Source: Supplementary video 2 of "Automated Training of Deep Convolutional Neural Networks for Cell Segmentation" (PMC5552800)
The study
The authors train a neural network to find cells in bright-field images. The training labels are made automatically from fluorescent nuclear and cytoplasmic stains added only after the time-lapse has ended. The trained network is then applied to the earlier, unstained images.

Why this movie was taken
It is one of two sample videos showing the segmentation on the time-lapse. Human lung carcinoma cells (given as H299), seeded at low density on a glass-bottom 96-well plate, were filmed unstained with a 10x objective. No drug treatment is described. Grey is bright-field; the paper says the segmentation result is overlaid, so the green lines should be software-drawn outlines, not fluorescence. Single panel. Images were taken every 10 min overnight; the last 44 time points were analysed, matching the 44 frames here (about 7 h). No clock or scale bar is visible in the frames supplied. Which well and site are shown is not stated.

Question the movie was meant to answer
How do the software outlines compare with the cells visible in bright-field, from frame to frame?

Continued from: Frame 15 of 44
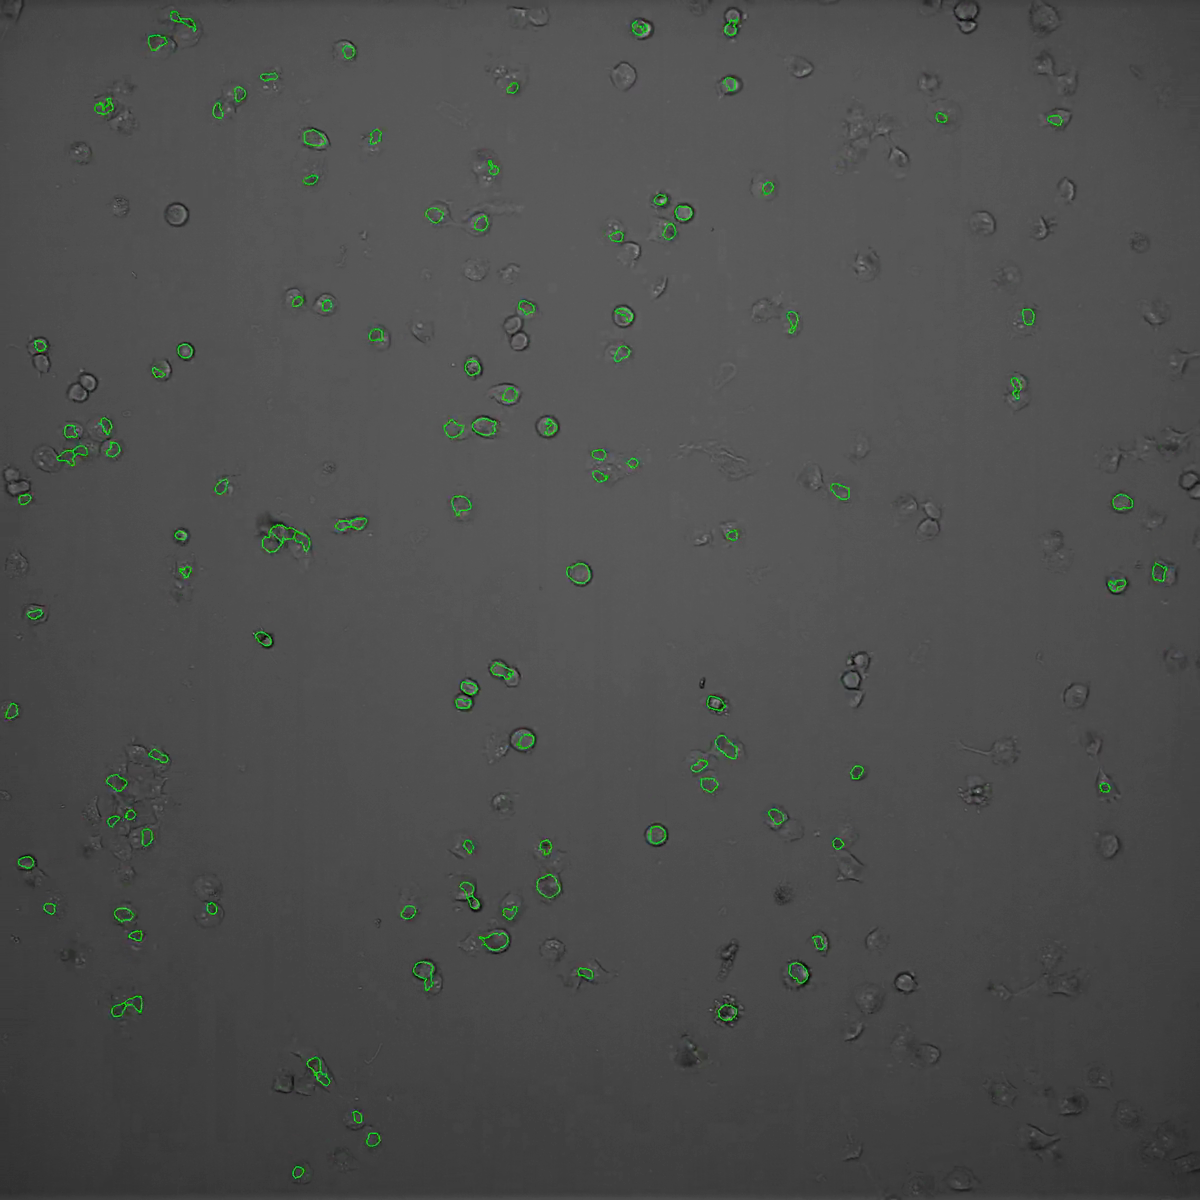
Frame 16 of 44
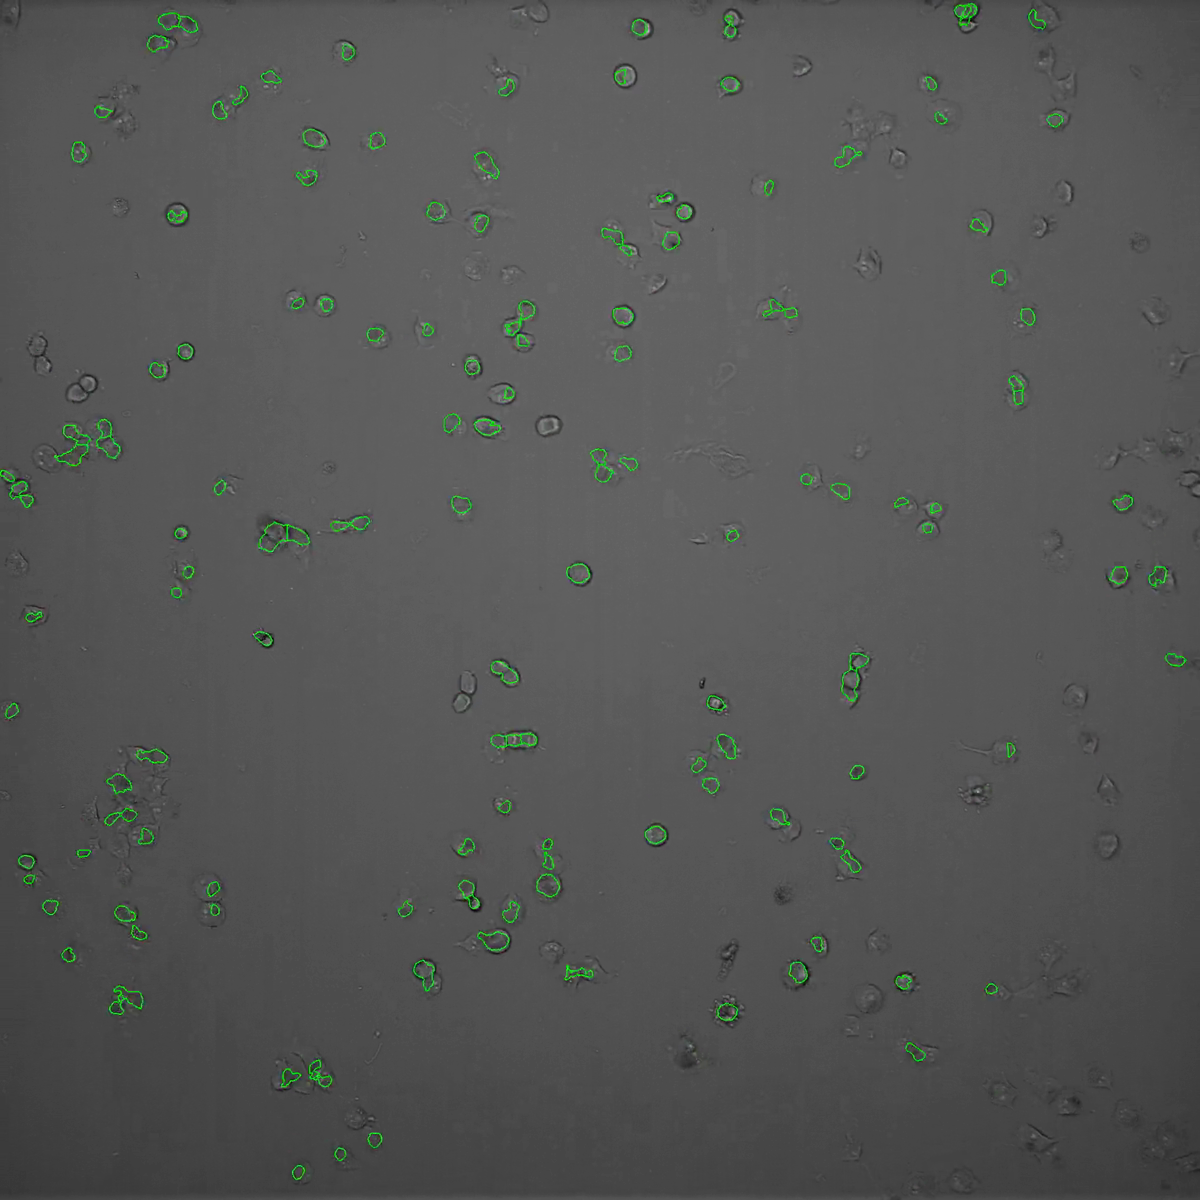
Mitosis continues at several stages at once. The large smooth round cell just below and right of the newly divided pair, left of centre, stretches in this one interval into a long, partitioned body, probably spindle elongation followed by ring contraction; the outline at its outer end may belong to the flat cell beside it. Higher up, a round cell becomes box-shaped, possibly early anaphase stretching, but it has no furrow yet.

The flat cell near the top that had been smoothing is now round with a sharp, dark rim. That strengthens mitotic entry over simple retraction, though only a split would confirm it. The dumbbell's daughters look less smooth and have begun to flatten, as if rebuilding adhesions, while the upper daughter of the newly divided pair lengthens.

Segmentation now outlines many cells it had missed, including the dumbbell's daughters and a three-cell chain right of centre, yet drops the newly divided pair. The extra outlines reflect detection, not a burst of proliferation.

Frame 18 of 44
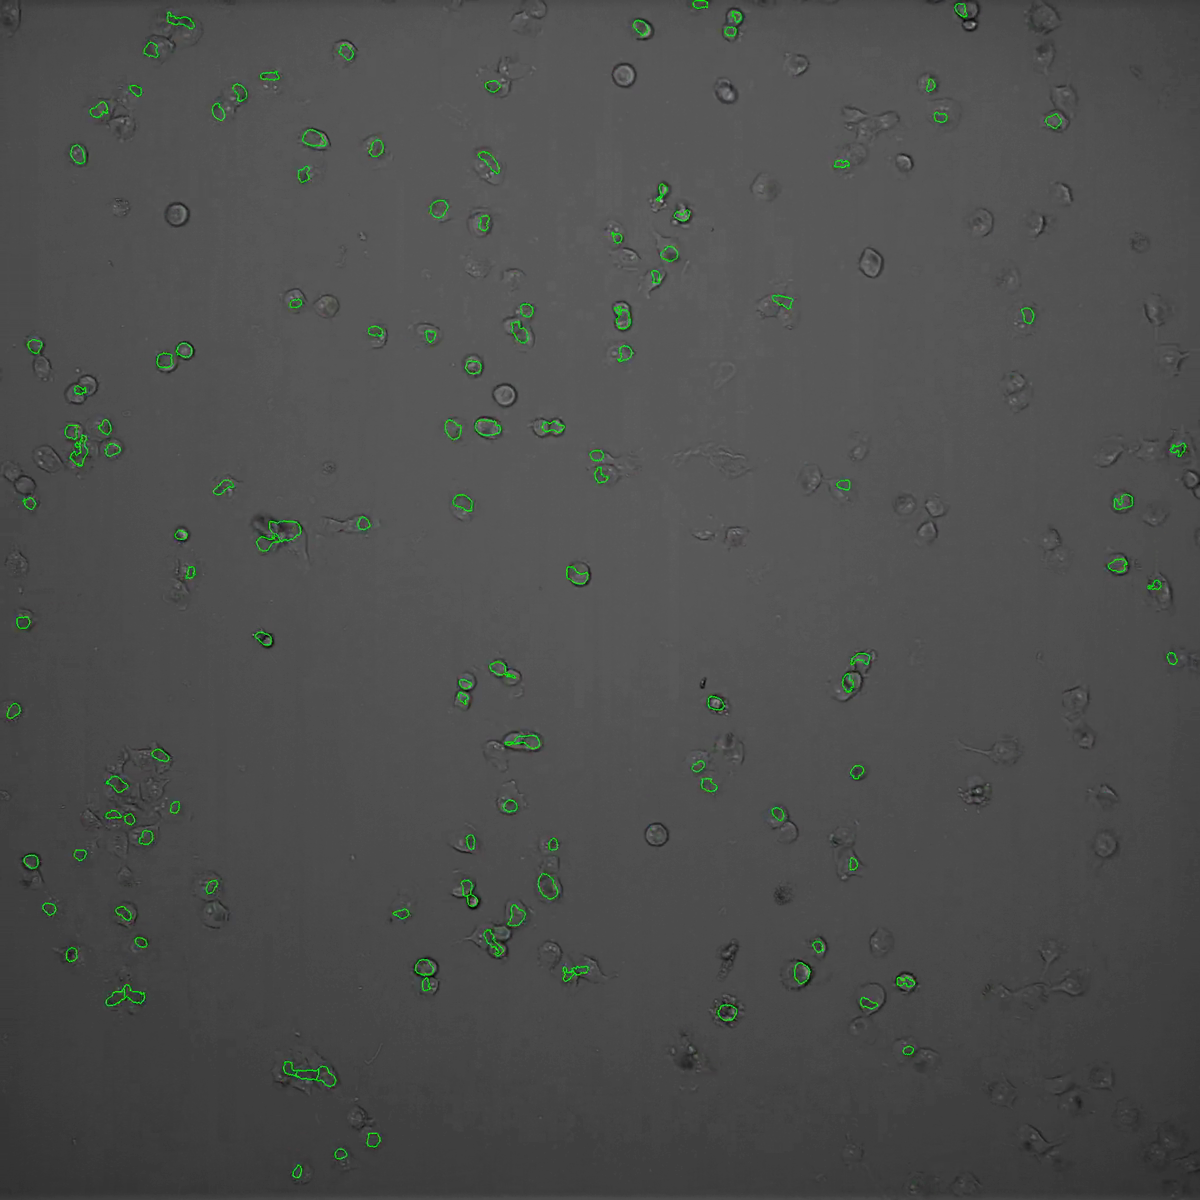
Three more cells move through cytokinesis. The box-shaped cell above centre-left was in early division: it splits into two small round bodies within one interval, and 10 min later they form a touching pair. Box shape to split in 10 min fits anaphase elongation followed by fast ring contraction. Left of lower centre, a smooth round cell pressed against a pointed one is two round bodies in the last interval. Above and right of the box cell, a cell that stayed round for about 100 min becomes elongated and two-lobed, probably furrowing, so its wait before anaphase was long.

Others are rounding. The oval cell just above and left of the box cell is fully round by frame 17 and stays so, while a ruffled, spread cell farther up and right becomes compact, angular and dark-rimmed. Adhesion loss plus cortical tension would do this; mitotic entry is likely but unproven.

Near the top centre, a sphere that had been smooth from the start breaks out in blebs within one interval, possibly the onset of apoptosis.

Segmentation outlines the box cell's daughters together, yet drops several persistent smooth round cells and a triplet right of centre.

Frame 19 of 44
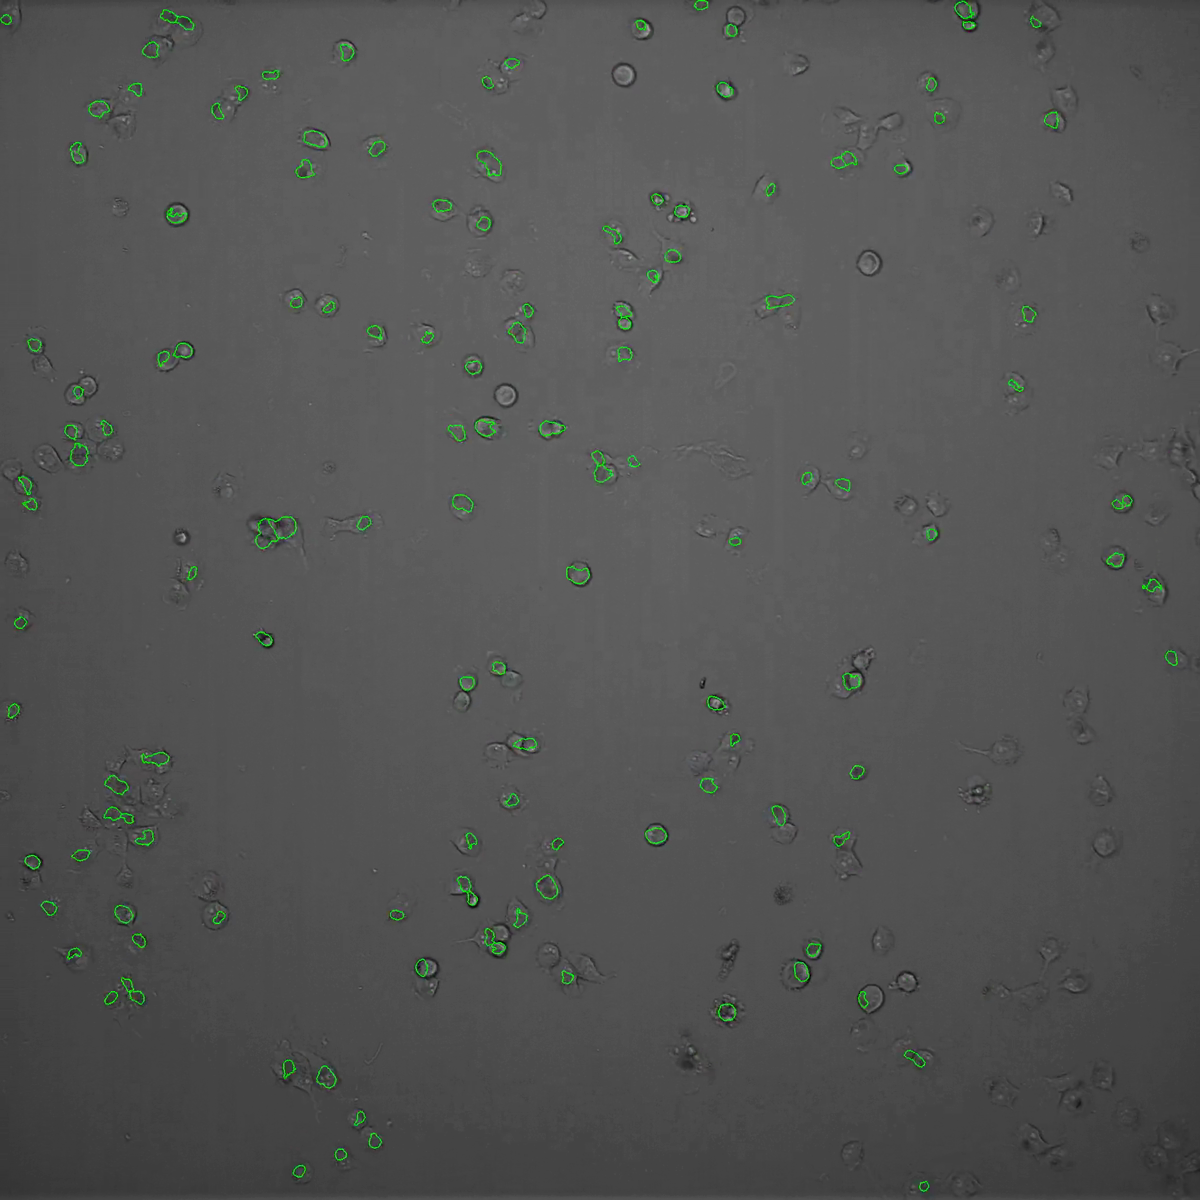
The two-lobed cell above centre was dividing: within this interval it resolves into two small round bodies, stacked and still touching. This follows directly from last interval's lobed shape and fits an actomyosin ring closing, although the final bridge is too fine to see here. The angular, dark-rimmed cell farther up and right is now an almost perfect sphere. Released adhesions and even cortical tension would produce that, which strengthens mitotic entry, but it has no furrow yet. At lower right, an oval cell also becomes rounder, another candidate.

Others change their grip in opposite directions. Below and left of centre, a cell draws in its upper lamella, while a compact cell near the lower left flattens into tapered ends.

Near the lower-right oval cell, a knobbly body turns smooth and round, so its knobs were probably reversible blebs rather than fragmentation.

The segmentation now outlines the new daughters separately and regains several smooth round cells, but still misses the new sphere.

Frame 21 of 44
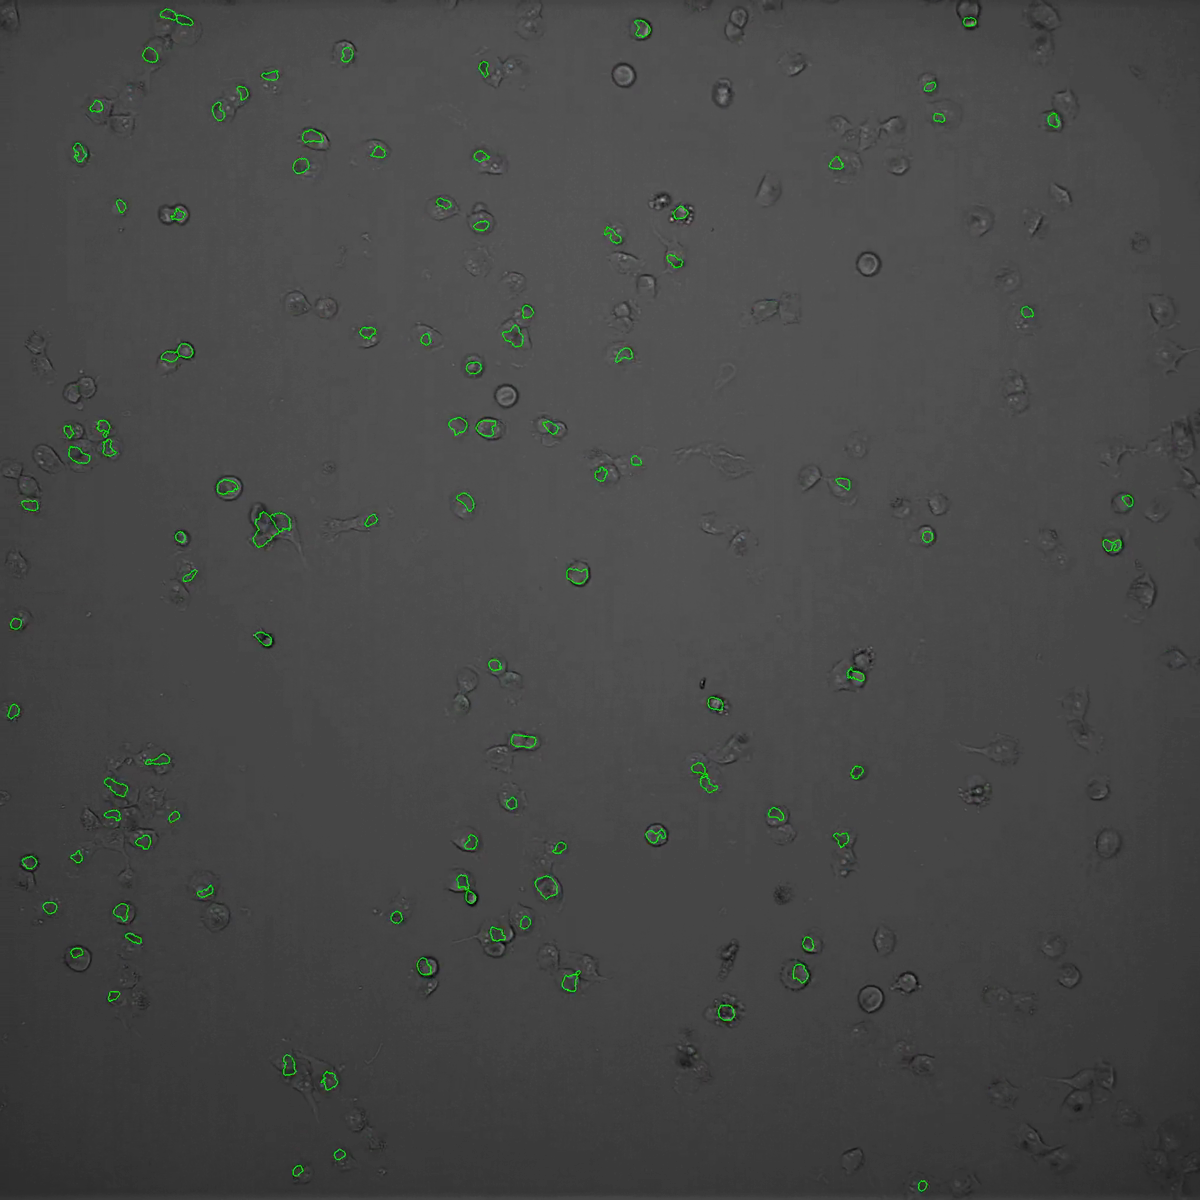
Mitosis is running in both directions. Near the upper-left edge, a cell that has been a dark-rimmed sphere for about 150 min becomes two touching bodies in the last interval, so a long round phase can still end in a split. Left of centre, beside the dark cluster, a flat cell becomes a large dark-rimmed sphere within the last interval, as adhesion release and cortical tension would produce; mitotic entry is likely. Another flat cell at lower left also rounds. The two spheres noted earlier persist without a furrow. At the right edge, a large oval cell rounds but stays one body.

Earlier daughters are rebuilding their grip: the stacked pair above centre turns irregular, with lumpy margins, and the box cell's daughters flatten. Near the top centre, the newly blebbing sphere is still ringed with beads 30 min after they appeared, beside a smaller body that has been knobbly since early in the movie. Blebbing this persistent suggests apoptosis, though bright-field alone cannot prove it.

Segmentation cuts the single right-edge cell into two lobes, outlines only one upper-left daughter, and drops the stacked pair as it respreads.

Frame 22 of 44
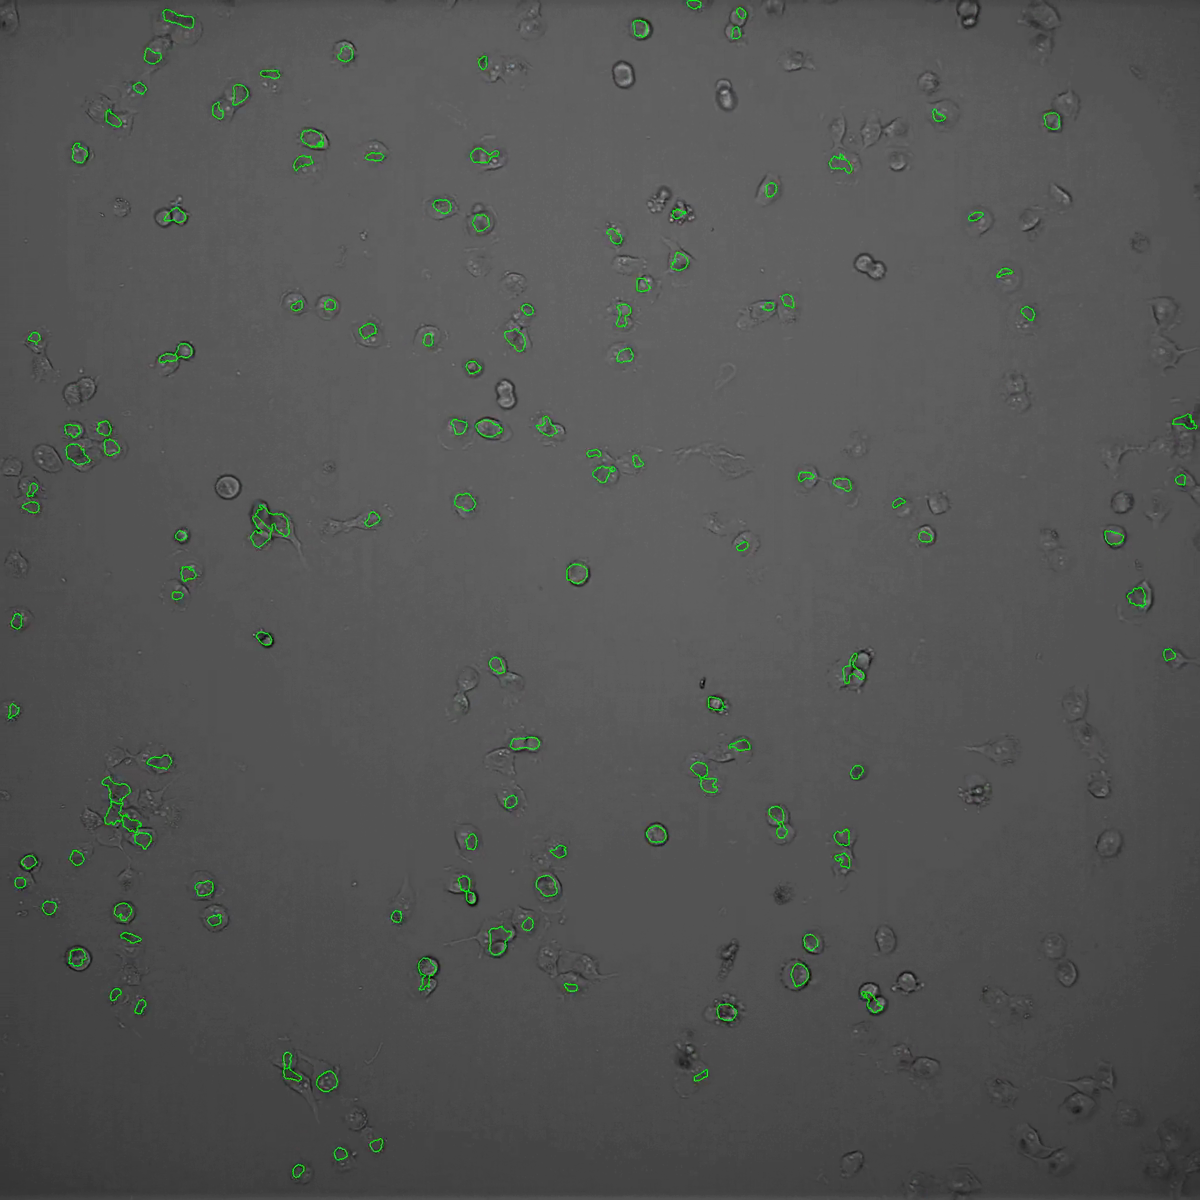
Three rounded cells cross from mitosis into cytokinesis within this one interval. The isolated sphere at upper right becomes a dumbbell, the one above centre becomes two stacked lobes, and a smooth sphere at lower right splits into two touching bodies. The sphere above centre had shown a band across its middle for the previous 30–40 min, probably the metaphase plate. Its lobes now lie on either side of that line, as expected when spindle forces pull chromatids apart and the actomyosin ring closes between them. Rounding to furrow took about 50 min, much of it with the plate visible, so anaphase onset rather than plate assembly was probably the slow step. The round cell at the upper centre lengthens slightly without a furrow, possibly early anaphase.

Near the top centre, both knobbly neighbours are ringed with vesicle-like beads. The larger was smooth until frame 17 and has not recovered in 40 min, which favours apoptosis, probably through caspase-driven contractility, over a passing burst of blebs.

Segmentation marks both lower-right lobes and recovers many flat cells, but misses the other two dividing cells.

